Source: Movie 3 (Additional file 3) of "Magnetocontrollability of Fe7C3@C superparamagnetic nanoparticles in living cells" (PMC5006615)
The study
The authors load cultured human fibrosarcoma cells (line HT1080) with superparamagnetic iron carbide nanoparticles coated in carbon (Fe7C3@C, "MNPs"), and study how the particles and the cells behave with or without a permanent magnet nearby.

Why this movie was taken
It follows a moving, MNP-loaded HT1080 cell in a magnetic field. Cells were incubated with MNPs for 24 h on glass-bottomed dishes and filmed at 37 °C, 5 % CO2. A small NdFeB magnet was put inside the dish; it lies below the field of view. Observed cells were within about 1 mm of it (about 0.15 to 0.1 T). The image is a single greyscale transmitted-light view (exact contrast mode not stated for this movie), with no fluorescent marker. The paper's drawing of this movie shows MNPs as black dots. The file has 97 frames. The paper used 10 min intervals for long recordings and 1 min for short ones, but does not say which applies here. No clock or scale bar is visible in the frames supplied.

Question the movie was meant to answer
Where are the MNP agglomerates within the cell over time, and how does their position relate to the magnet and to the cell's own movement?

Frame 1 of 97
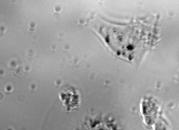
The main HT1080 cell is spread and adherent, and it carries its iron carbide load as discrete dark agglomerates that already sit mostly on the side facing the magnet. After 24 h of uptake such particles are usually held in endosomes and lysosomes, though related work in these cells proposes that carbon-coated iron particles are later released into the cytoplasm (PMC6364403). Each black spot may therefore be a cluster of packed vesicles or a free aggregate; no membrane marker tells which here.

Normally, dynein and kinesin carry such organelles along microtubules and tend to gather lysosomes near the nucleus, while actin protrusion, adhesion turnover and myosin contraction move the cell. The magnet adds a steady pull on the load. The experiment asks whether that pull sets its position, even as the cell changes direction, or whether transport and cell movement do.

The cell's smooth, concave margins suggest contractile tension between anchored corners, but one flank is rough and ridged, probably an actin-rich ruffling front. The largest agglomerate and several smaller ones lie near the magnet-facing corner, and another hugs the smooth edge opposite the ruffles. This fits magnetic pulling, but also ordinary rear or perinuclear clustering. Nearby, compact, rounder cells are crowded with dark material; they may be heavily loaded, poorly attached or dying.

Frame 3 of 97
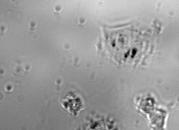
The HT1080 cell widens its protrusion from the flank that was already ruffling onto its magnet-facing side. The opposite, smooth flank first loses its sharp border near the magnet-facing corner, and then the pointed far corner pulls in. A broad, thin, ridged margin now spreads beyond the agglomerates toward the magnet, probably actin-driven lamella with ruffles or folds, while the retracting corner releases its adhesions. So much remodelling in two frames fits 10 min intervals better than 1 min.

Inside, the agglomerates gather: the largest lines up with its neighbour and they join into one elongated body, while the smaller spots beside it form a second. Both point roughly toward the magnet, as expected if magnetised particles attract one another end to end, though the ridges run similarly, so cytoskeletal alignment could contribute. The flank agglomerate has moved inward with the changing edge. The load stays magnet-side but no longer abuts the border, so it does not simply lie at the magnet-nearest limit.

The compact neighbour farther along reshapes strongly, making death less likely for it.

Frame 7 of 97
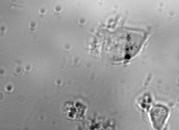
The HT1080 cell repolarises, and its protrusion now runs sideways to the magnet's pull. Ruffling spreads over the flank opposite the old protruding side, which turns into a smooth, taut edge and pulls in. By the end the magnet-facing margin has also drawn back to a firm, curved border. This fits actin assembly dominating the new front and myosin contraction the rear, so the magnet is not dictating the direction of travel.

The load rearranges separately. The two dark bodies join end to end, and smaller spots fall in behind, forming a chain that points toward the magnet with the largest agglomerate nearest it. Field-induced attraction between loaded vesicles probably contributes. That agglomerate first shifts magnetward, then stays nearly level while the retracting margin reaches it, so its new contact with the border is largely the cell's doing. Since the chain also lies in the rear half, magnetic pull and rearward organelle positioning remain entangled.

The paler cell of the neighbouring pair rounds up and then respreads, so it is alive.

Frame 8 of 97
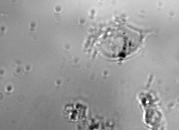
The HT1080 cell now moves sideways to the magnet's pull and carries its load with it. Ruffles advance at the front while the opposite flank pulls in and leaves a thin tail, probably a retraction fibre still anchored where the old corner adhered. Actin-driven protrusion and rear contraction thus appear coupled. A shift of roughly a tenth of the cell's length in one frame again fits 10 min intervals better than 1 min.

The largest agglomerate travels about as far as the cell body, yet stays against the magnet-facing margin, even moving slightly away from the magnet as that border does. The cell therefore sets where the load goes, while magnetic pull probably helps hold it to one side. It now lies near the middle of the cell body's long axis, which weakens simple rear clustering. The chain behind it bends slightly, perhaps around the nucleus.

The paler neighbour draws up against its loaded partner, whose dark bodies rearrange.

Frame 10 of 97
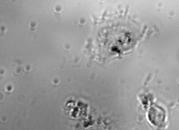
The HT1080 cell stops advancing in one direction and spreads as a broad fan. Ruffles now occupy the far side from the magnet, the old front and the adjoining magnet-facing corner, and a small ruffled patch also appears at the corner of the former rear, beyond an otherwise firm, taut flank. The cell body barely moves, so new actin protrusions are probably competing before one wins.

The load splits up. The largest agglomerate moves inward and frontward, away from the magnet by a little under a tenth of the cell's length, leaving a wider strip of cytoplasm at the border. The chain behind it breaks, and its far spots stay put or drift slightly rearward. Magnetic attraction was therefore too weak to keep the spots linked; in PC3 cells, chains of magnetic endosomes likewise come apart when motor forces exceed the magnetic attraction between them (PMC2850365). Cytoplasm dragged by the spreading margin could also separate them. The load still lies magnet-side, but the pull looks like a bias, not a lock.

The paler neighbour spreads beside its loaded partner, then contracts into a smooth oval.

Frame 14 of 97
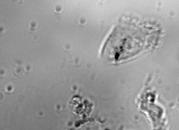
The HT1080 cell reverses its polarity. The old front first separates into a ruffled band, then withdraws and becomes a smooth, taut rear, while ruffles build up at the former rear and along the far side. Actin assembly has probably shifted to the new front, with myosin contraction consolidating the opposite edge. The turn is again sideways to the pull.

The largest agglomerate stays nearly level at first, then moves magnetward by roughly a tenth of the cell's length as the ruffled magnet-facing margin spreads. It ends close to that margin as the border firms up. The smaller spots shift magnetward and toward the new rear, rebuilding a chain behind it by the last frame, so its earlier break was reversible. Magnetic pull and mutual attraction fit this, though cytoplasmic flow or motors could contribute. The load keeps its magnet-side position through the reversal, but becomes rear-sided mainly because the cell reshapes around it.

The paler neighbour lengthens again from its oval.

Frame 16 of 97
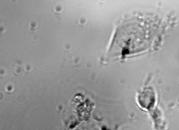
The HT1080 cell consolidates its reversed polarity and migrates sideways to the magnet, with some movement away from it. The smooth rear pulls in first, then the ruffled front spreads farther. Contraction may therefore lead protrusion in this cycle. A thin, pointed corner with a small tip then extends back from the rear over ground the cell had just left, either a retraction fibre coming into view or a first new protrusion at the rear.

The largest agglomerate is carried forward by about a tenth of the cell's length, mostly during rear retraction, and shifts slightly away from the magnet as that margin withdraws. A nearby spot joins it, first as a second lobe and then within a more compact mass. Field-induced attraction probably contributes, though crowding could too. The remaining spots still trail away from the magnet. Dark material also extends across the border as a small nub; magnetic load may be straining the cortex, but a retraction fibre could look similar. Cell movement sets the load's travel, while its magnet-side bias persists.

In the neighbouring pair, the upper part rounds into an oval and the lower narrows, though overlap obscures which cell is which.

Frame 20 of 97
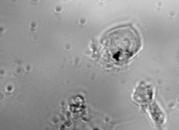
The HT1080 cell reverses polarity again, turning its taut rear into the front. Ruffles appear along the old rear while the old front is still ruffled. Only then does the old front collapse into a smooth arc and the cell moves off, sideways and somewhat toward the magnet. New actin assembly therefore precedes full retraction here, so contraction need not lead every cycle.

The largest agglomerate barely moves during the switch, then travels with the cell body by about a seventh of its length, drifting slightly magnetward. The smaller spots drop magnetward first and settle beside it along the magnet-facing border. Their row now runs across the pull, then gaps open, so linkage along the field is not enforced, though magnet-side accumulation strengthens. Nuclear crowding or cytoplasmic flow could contribute. The advancing margin now extends beyond the load, and the nub is gone, making membrane or a retraction fibre likelier than cortex-piercing load.

In the neighbouring pair, the upper oval roughens and reshapes.

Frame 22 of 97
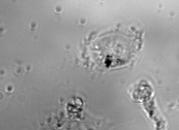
The HT1080 cell advances briefly, then loses its single polarity and spreads at both ends. Its smooth rear first draws inward on the magnet-facing side. Ruffles then break out along this old rear and the far side while the existing front keeps spreading, probably because renewed actin assembly is competing with rear contraction. As before the last switch, ruffles appear at the rear while the front is still active, but no reversal is visible yet.

The largest agglomerate first drops magnetward by about a tenth of the cell's length and meets the border, then moves mainly frontward with the spreading body. The border later firms up slightly beyond it. A separate dark spot on its far side appears to join it, lengthening it along the pull, which suits magnetic attraction, although body flow could also crowd them. The smaller spots gather magnet-side behind it.

In the neighbouring pair, the upper part rounds up while the lower narrows and stretches; dark material shifts toward the lower part, but overlap prevents assigning it to either cell.

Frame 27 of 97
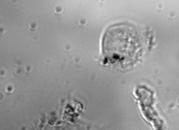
The HT1080 cell completes the reversal that the two-ended ruffling left undecided. Ruffles concentrate along the far side and the former rear, the old front fades, and its flank then becomes a smooth, taut arc that finally wraps around the far side. As at the last switch, new protrusion precedes full retraction, so contraction probably consolidates the rear rather than starting the turn. The cell now advances sideways to the pull.

The largest agglomerate barely moves sideways while the body shifts past it, so a front-sided load becomes rear-sided. The spot that had joined its far side separates again, then apparently drops magnetward into a row along the magnet-facing border, which suits magnetic pull. The main mass later drifts slightly away from the magnet and, in the last step, apparently splits: a fragment stays in the rear corner while the larger part lies farther forward. Rear anchoring or cytoplasmic flow could have overcome mutual attraction.

In the neighbouring pair, the rounded upper part becomes angular and broadens into the lower.

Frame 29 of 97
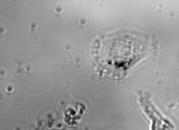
The HT1080 cell begins another reversal, turning its taut rear into a ruffled margin while the old front is still active. The new spreading then wraps onto the magnet-facing side, and only afterward does the flank between that side and the old front become a straight, taut edge. This again suggests that actin assembly starts the turn and contraction follows, although the old front has faded rather than fully retracted.

The whole cell body shifts magnetward by about an eighth of its length, and the largest agglomerate moves nearly as far. The fragment left in the rear corner moves inward as that corner becomes protrusive, so any anchoring there was temporary. The load regathers into a row beside the probable nucleus, running across the pull. A wider agglomerate-free margin now separates it from the magnet-facing border; thin, actin-rich lamella may exclude such bulky cargo, so magnetic pull does not drive it to the edge.

In the neighbouring pair, the upper outline flattens into a ruffled tip and the lower part forks.

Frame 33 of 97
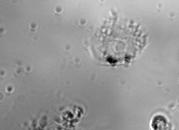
The HT1080 cell abandons its developing reversal and migrates away from the magnet instead. Ruffling shifts around the periphery, from the recently activated side to the far side and then the opposite flank, while the magnet-facing margin becomes smooth and taut and the first flank follows. Probably the zone of actin assembly travels along the cortex, with contraction consolidating the margins it leaves.

The load first divides into a compact largest agglomerate and an elongated group along the taut edge. The largest agglomerate dips slightly magnetward, then is carried away from the magnet by about an eighth of the cell's length, staying between the probable nucleus and the magnet-facing border. The pull thus neither stops nor steers the cell, but load side and rear now coincide, so this phase cannot separate magnetic bias from rear clustering. A small dark spot leads the load into the magnet-facing corner, slides along the border and ends against the largest agglomerate. It is probably a minor agglomerate pushed ahead of the rest by the pull or by local flow, then swept back as the corner retracts.

In the neighbouring pair, the forked protrusion collapses, briefly leaving a thin fibre, and the visible part rounds up; mitosis or detachment could explain this.

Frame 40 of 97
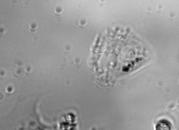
The HT1080 cell carries its front almost all the way around its periphery, so its polarity turns rather than flips. Ruffling passes from the far side through one flank to the magnet-facing margin, then up the opposite flank and back to the far side. Smooth, taut edges follow in the same order, which strengthens the idea of actin assembly travelling along the cortex with contraction consolidating behind it.

The front now faces the magnet for a while, separating magnetic bias from rear clustering. The largest agglomerate stays on the magnet-facing side of the probable nucleus. It first shifts slightly away from the magnet, then moves magnetward by about a fifth of the cell's length, but the nucleus makes most of the same move, so the cell body is carrying it. A broad ruffled margin still lies beyond it. The smaller spots first gather close to the nucleus, then form an oblique row along the new taut edge, with the largest nearest the magnet. Nuclear crowding and the contracting edge probably shape this row alongside mutual attraction.

The rounded neighbour flattens and rounds again more than once, which fits unstable attachment better than a single mitotic rounding. A long, smooth, curved margin appears beside the neighbouring loaded mass, probably a cell's edge.

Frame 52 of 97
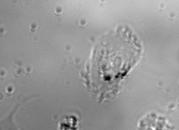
The HT1080 cell turns twice more. It first protrudes away from the magnet and sideways while its magnet-facing end narrows to a tail between taut edges, the tip probably still adherent. Ruffles then break out along the taut flank opposite the sideways front, the far side smooths temporarily, and the region around the tail re-spreads. Actin assembly has probably reactivated a contracted rear; ruffling on the far side later keeps the cell bipolar.

The largest agglomerate stays at the tail's base, although the tail extends nearer the magnet. The narrow neck or the cytoskeleton probably blocks such bulky cargo. As the magnet-facing region widens, this agglomerate moves magnetward by about a fifth of the cell's length, but the nuclear region moves almost exactly as far. Cell-body movement therefore accounts for this shift without extra pull, and the load does not advance into the widened region. Smaller spots clump, then realign along the taut edge, across the pull.

A rounded neighbour re-spreads with ruffles, so it is alive. The curved margin keeps moving away from the loaded mass, which stays put; a spreading cell's edge or another cell's retreating rear would both look like this, so its owner is unresolved.

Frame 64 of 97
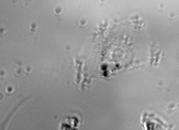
The HT1080 cell fails to settle on one front and spreads in several directions. At first the far side smooths while the flanks and magnet-facing region stay ruffled. The magnet-facing region then loses its ruffles and becomes a smooth, concave border, and ruffling returns to the far side, shifts among the flanks and ends as separate patches at thinly spread corners. Actin-driven protrusions are probably competing, with contractile edges strung between adhesive corners; this is less orderly than the earlier travelling front.

The largest agglomerate first moves magnetward by about a tenth of the cell's length, nearly in step with the probable nucleus. As the border draws back, it is then carried away from the magnet by about a fifth, somewhat farther than the nucleus moves. The contracting border therefore probably pushes the load inward against the pull, though it remains magnet-side. A second agglomerate leaves the taut flank, joins the row, and ends directly magnetward of the largest. This end-to-end pairing fits magnetic attraction, although crowding at the edge could have brought them together.

The neighbour nearer the magnet turns from rounded and ruffled to angular, revealing dark load.

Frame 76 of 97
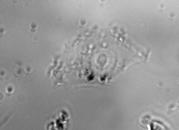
The HT1080 cell resolves its competing protrusions into a sideways front, then shifts the ruffling around its edge. The opposite flank first tightens into a smooth, pointed tail. Ruffles next spread along the magnet-facing margin, a small patch flickers at the tail tip, the far side becomes ruffled, and finally the magnet-facing margin turns into a taut border. This partly resembles the earlier travelling front, with contraction probably consolidating each margin that actin assembly leaves.

The end-to-end pair seen before is lost almost at once, so magnetic pairing was weak or partly incidental. The largest agglomerate travels sideways with the nuclear region by about a sixth of the cell's length, without entering the broad ruffled margin toward the magnet. Later it drops magnetward, largely together with the nuclear region, as the border draws back. Smaller spots briefly shift inward near the nucleus, then regather as a second agglomerate beside the largest. Both now flank the nucleus's magnet-facing side, across the pull, so nuclear position probably shapes the magnetic bias.

The loaded neighbour stretches its dark bodies into a chain roughly along the pull.

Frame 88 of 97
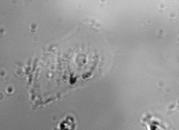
The HT1080 cell briefly reactivates its tail, then commits to its existing sideways front. The tail tip first spreads into a ruffled patch and the far side ruffles too, but the patch fades as the rear pulls in. The nuclear region then moves faster, about a fifth of the cell's length in all. This suggests that the stronger actin-driven front won and that rear release let the cell body follow.

The largest agglomerate travels with the nuclear region, drifting only slightly magnetward. The new front corner reaches much nearer the magnet, yet no load enters it, so nuclear or cytoskeletal confinement probably outweighs the pull. The second agglomerate breaks into spots, regathers, and ends stretched obliquely along the nucleus's rear side, parallel to the taut border. Meanwhile the largest lengthens along the pull as small spots crowd its far side. A dark spot over the nuclear region could be a vesicle or nucleolar contrast.

The loaded neighbour's chain quickly compacts, so its alignment with the pull was transient.

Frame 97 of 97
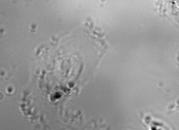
The HT1080 cell gives up its sideways front and becomes multipolar. Ruffling concentrates at the magnet-facing corner as the old front's flank turns smooth, then breaks out along the far side and former rear. Actin assembly has probably shifted around the cortex again, but no single front has won by the end.

The largest agglomerate first travels with the nuclear region. Spots on its front side gather into another clump, making a row across the pull. Over the last three frame steps the largest drops magnetward by about a tenth of the cell's length, more than twice as far as the nucleus, and ends farther from it than at any earlier point since the nucleus became clear. It apparently absorbs that clump at the end, leaving an oblique chain. Magnetic pull fits this, though flow into the widening corner could help; nuclear confinement is therefore leaky. Through every turn, the main load stays magnet-side of the nucleus while travel direction varies, so the field probably biases load position without steering the cell.

The loaded neighbour leaves view; a ruffled margin, perhaps its own, spreads toward the main cell.

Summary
HT1080 cells hold the particles as dark agglomerates, probably packed endosomes and lysosomes, perhaps with some particles later free in the cytoplasm (PMC6364403). Actin-driven ruffling moves the cell while contraction pulls in its rear, and the magnet adds a pull on the load. No clock is visible; at a probable 10 min per frame, the movie spans about 16 h.

The cell starts angular with one flank already ruffling and its largest agglomerates magnet-side (frame 1). It spreads by frame 3, moves sideways to the pull (7-8), then reverses at frames 10-14, 16-20 and 22-27. New ruffles often appear before the old front fully retracts. At frames 29-33 it moves away from the magnet, and by 40 its front has travelled around most of the periphery. Later it re-spreads a tail (52), becomes multipolar (64), moves sideways (76-88) and ends multipolar (97), having shifted overall sideways and magnetward. Throughout, agglomerates join, split and form rows, but the largest stays on the nucleus's magnet-facing side wherever the nucleus can be made out.

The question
The movie answers this partly. The main load stays between the probable nucleus and the magnet-facing margin, although small spots stray (10). Migration direction changes the load's place relative to front and rear but not this side: front-sided load becomes rear-sided at 22-27, and load lies rearward when the cell leaves the magnet (33) but frontward when ruffling faces it (33-40). This argues against simple rear clustering. From 33 to 88 the largest agglomerate mostly moves with the nucleus, staying roughly a fifth of a cell length magnetward of it; only at the end (94-97) does it clearly drop farther. The cell carries its load sideways and even away from the magnet (8, 16, 33, 64), so the pull appears to bias load position without steering.

The study's other recordings urge caution. Without a magnet, a steadily migrating cell also kept its main spots on one flank of the nucleus for about 50 frames. In another cell with the magnet below, large rod-like agglomerates lay for a time along the side away from it. A one-sided load can thus arise without the field, and the field does not always impose it. What is unusual here is that the side survives repeated turns, but one cell without a moved-magnet test cannot prove that the field causes this.

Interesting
1. Ruffling travels around the periphery, with smooth edges following (29-40, partly 64-76). This could be a cortical actin wave. The pattern is fairly clear, the mechanism a guess. Image LifeAct with a myosin reporter, inhibit Arp2/3 or myosin II, and compare unloaded cells.

2. The largest agglomerate stays out of broad lamellae and the narrow tail, even when these extend toward the magnet (40, 52, 88), and it keeps step with the nucleus. The nucleus and cytoskeleton may confine bulky cargo more strongly than the field pulls it. Exclusion is clear; its cause is uncertain. Label LAMP1, microtubules and DNA, then add nocodazole or latrunculin, or move the magnet around the dish.

3. Agglomerates repeatedly join and separate, and chains along the pull do not last (7-10, 64-76). They may dock reversibly through magnetic attraction rather than fuse; in PC3 cells, magnetic endosomes form chains in a field and motors can pull them apart (PMC2850365). I am moderately sure of the reversibility, less of the cause, because overlap can mimic joining. Track LAMP1-labelled membranes at short intervals while removing and restoring the field.

